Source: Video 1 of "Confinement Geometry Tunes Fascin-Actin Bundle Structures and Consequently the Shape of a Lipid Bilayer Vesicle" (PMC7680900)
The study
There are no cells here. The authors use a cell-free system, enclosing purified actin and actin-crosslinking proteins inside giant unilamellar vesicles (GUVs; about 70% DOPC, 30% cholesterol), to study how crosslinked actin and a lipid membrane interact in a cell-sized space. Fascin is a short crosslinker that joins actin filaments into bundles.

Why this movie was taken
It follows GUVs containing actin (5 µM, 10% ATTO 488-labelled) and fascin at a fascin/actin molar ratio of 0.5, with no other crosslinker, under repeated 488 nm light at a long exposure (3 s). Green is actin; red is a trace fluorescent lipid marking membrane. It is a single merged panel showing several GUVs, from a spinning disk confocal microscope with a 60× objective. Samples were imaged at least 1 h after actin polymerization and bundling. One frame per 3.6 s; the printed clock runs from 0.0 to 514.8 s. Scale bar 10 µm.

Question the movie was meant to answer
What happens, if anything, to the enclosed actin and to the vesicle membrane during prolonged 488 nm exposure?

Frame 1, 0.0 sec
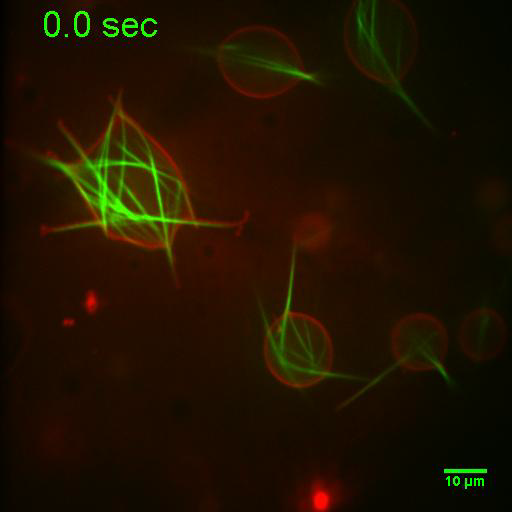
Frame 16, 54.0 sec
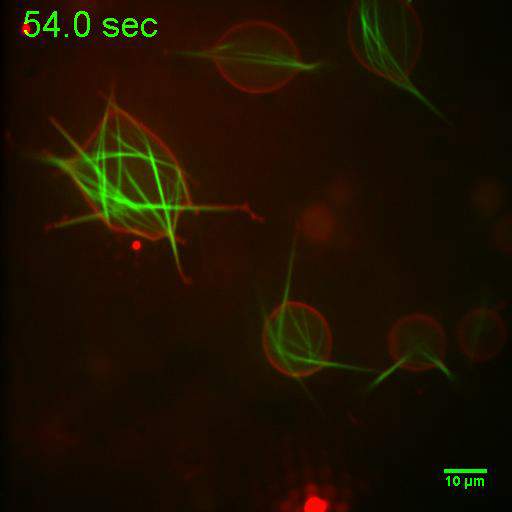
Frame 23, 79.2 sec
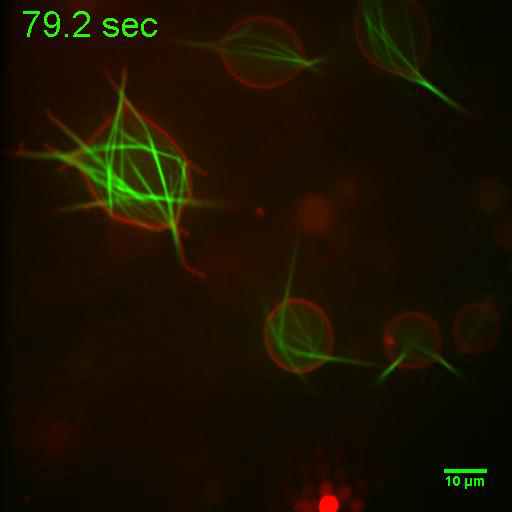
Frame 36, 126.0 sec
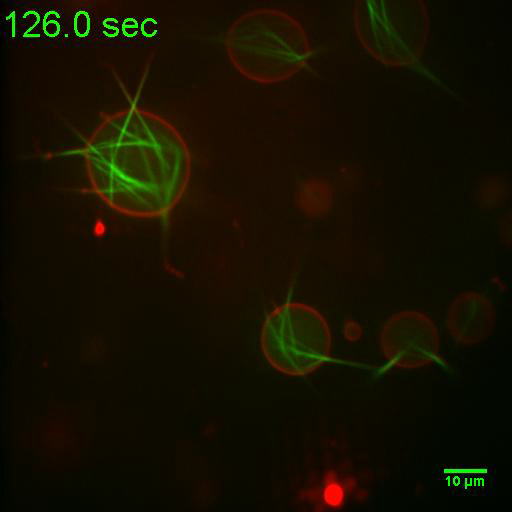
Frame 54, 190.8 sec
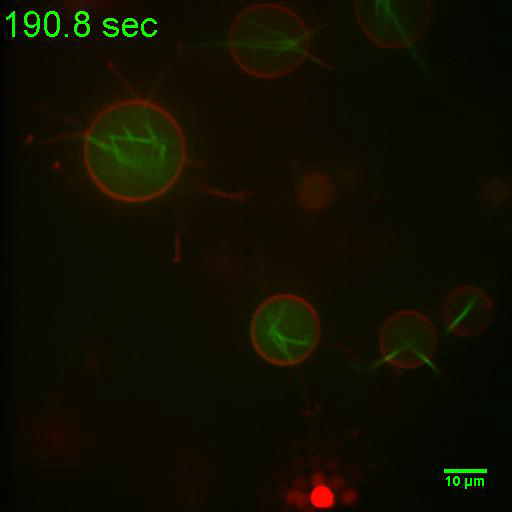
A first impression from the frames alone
The vesicle rounds while its protruding bundles still look straight and stiff, so rounding may be membrane retreat along intact bundles. Seen: between about 68 and 130 s the angular membrane becomes circular. The two apex bundles end up as a straight, actin-filled X outside a smooth contour, and other spikes keep straight actin cores. Many internal struts are still present. The notes favour a weakening scaffold, but soft bundles should buckle under a rounding membrane, and these do not visibly buckle. Inference: the load may be relieved because bundle ends change from tenting the membrane broadly to sitting in narrow membrane tubes, leaving the body free to become spherical. That could follow from a change in the membrane (tension, rigidity or light-driven lipid oxidation) or from loss of bundle-bundle junctions, without softening of individual bundles. Slow tilt is a confounder, although the corner vesicle also loses its taper.

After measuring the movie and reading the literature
Vesicle rounds up before its bundles fully vanish
Under blue light one artificial cell stretched by internal actin rods becomes round while several rods still poke out straight, but over the same minute the rods dim and some bend or break inside, so a weakening skeleton is the likeliest, though untested, cause.

What is missing comes first: nothing here measures bundle stiffness, membrane tension or 3D shape, and bleaching was not separated from actin loss. The cause is therefore inferred, and the observation rests on one vesicle.

Stiff fascin-actin rods hold that vesicle in an angular shape. Under repeated blue exposures it becomes spherical, and the first reader noticed straight, actin-filled rods still sticking out of the round body. This is real. A traced contour shows elongation steady for about a minute, falling from about 72 s, halved at 119 s and at a quarter by 130 s. One apex rod keeps its length of about 33.5 um while more of it lies outside the body, so the membrane does retreat along a standing rod.

'Intact' is where the reading fails. Bundle signal inside the vesicle first drops below 90% at 72 s, like the shape, and is halved at 130 s. One traced rod acquires a bend (11 to 22 degrees), and another thins to about a quarter and is interrupted by frames 36-38. One spike dims in actin at 58-79 s while its lipid stays in focus.

Some measurements go the other way. The left arms stay bright to 119 s. The second rod first straightens, as if unloaded, before it breaks. Tilt could add to the bends. These fit loss of a few struts or junctions as well as general softening.

Nor does the timing generalise. Of two other fascin movies measured, Video 2 is roughly concurrent and Video 4 stays elongated until most bundle signal is gone: a clear shape lead in 0 of 2. The 11 s lead in the main vesicle should not be leaned on.

Against a membrane-only cause, Video 6 keeps its alpha-actinin bundles under 3 s exposures and grows more angular; but its crosslinker differs and it starts nearly round. The paper's statement that light does nothing without actin is similarly weak if those vesicles are already round.

The source prints this moment as the 2-min panel of Figure 1 and attributes reversal to disassembly. The nearest independent paper, PMC8050101, reports light-damaged actin letting deflated vesicles relax. What remains new is only the order of events in one vesicle. I commit to weakening and breakage of the scaffold at about 68%, and rate the finding as ordinary.

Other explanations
1) Loss of junctions or of a few load-bearing struts, without softening of every bundle. FOR: one spike's actin fades at rounding onset; bundle B straightens first, as if unloaded; left arms stay bright; ends change from broad tents to narrow tubes. AGAINST: overall bundle signal falls and A bends. About 18%; may act together with the main cause.
2) Membrane change (tension, rigidity, lipid photo-oxidation) with intact bundles. AGAINST: Video 6 does not round (weak control, see above); the paper states no light effect without actin, also weak if those vesicles are already round. FOR: bundle B straightens first. Not tested directly. About 8%.
3) Rotation, defocus or drift. FOR: some spikes leave focus and the vesicle drifts. AGAINST: corners and elongation go for good, circularity 0.998-0.999 from 187 s. About 4% as full cause; certainly contributes to dimming and projected bends.
4) Bleaching explains all the dimming. AGAINST: bundles separate and haze rises. FOR: Video 6 mean signal falls 123 to 43 with bundles kept, so bleaching is large. About 2%.

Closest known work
PMC7680900 (source, opened): same vesicle and event in Fig. 1, explained as disassembly. PMC8050101 (opened by passages) is the nearest independent paper: raised laser power depolymerises actin by photodamage in deflated GUVs, which lose support and often become flat and round (Fig. 6b). Same: light, actin loss, shape relaxation. Differs: described as cortices; no shape-against-bundle order in the passages read. PMC9538341 (opened by passages): review on light, reactive oxygen species and actin. PMC4934920 and PMC12709404: seen in search only. LEFT AS NEW: only the timing in one vesicle, deformation halved at 119 s and bundle signal at 130 s, with one rod's length kept as the body retreats.

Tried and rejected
Threshold segmentation and an over-smoothed tracer failed on overlay and were replaced by a check. Jumped traces in a check (A18-20, B32, B38) discarded. The claim that Video 2 repeats the shape lead was withdrawn after re-reading a check: it is roughly concurrent. The claim that rising haze rules out bleaching was weakened, since defocused light can add haze. Right-spike actin loss as sole trigger was not accepted. Searches for lipid photo-oxidation and tube theory gave no close match.

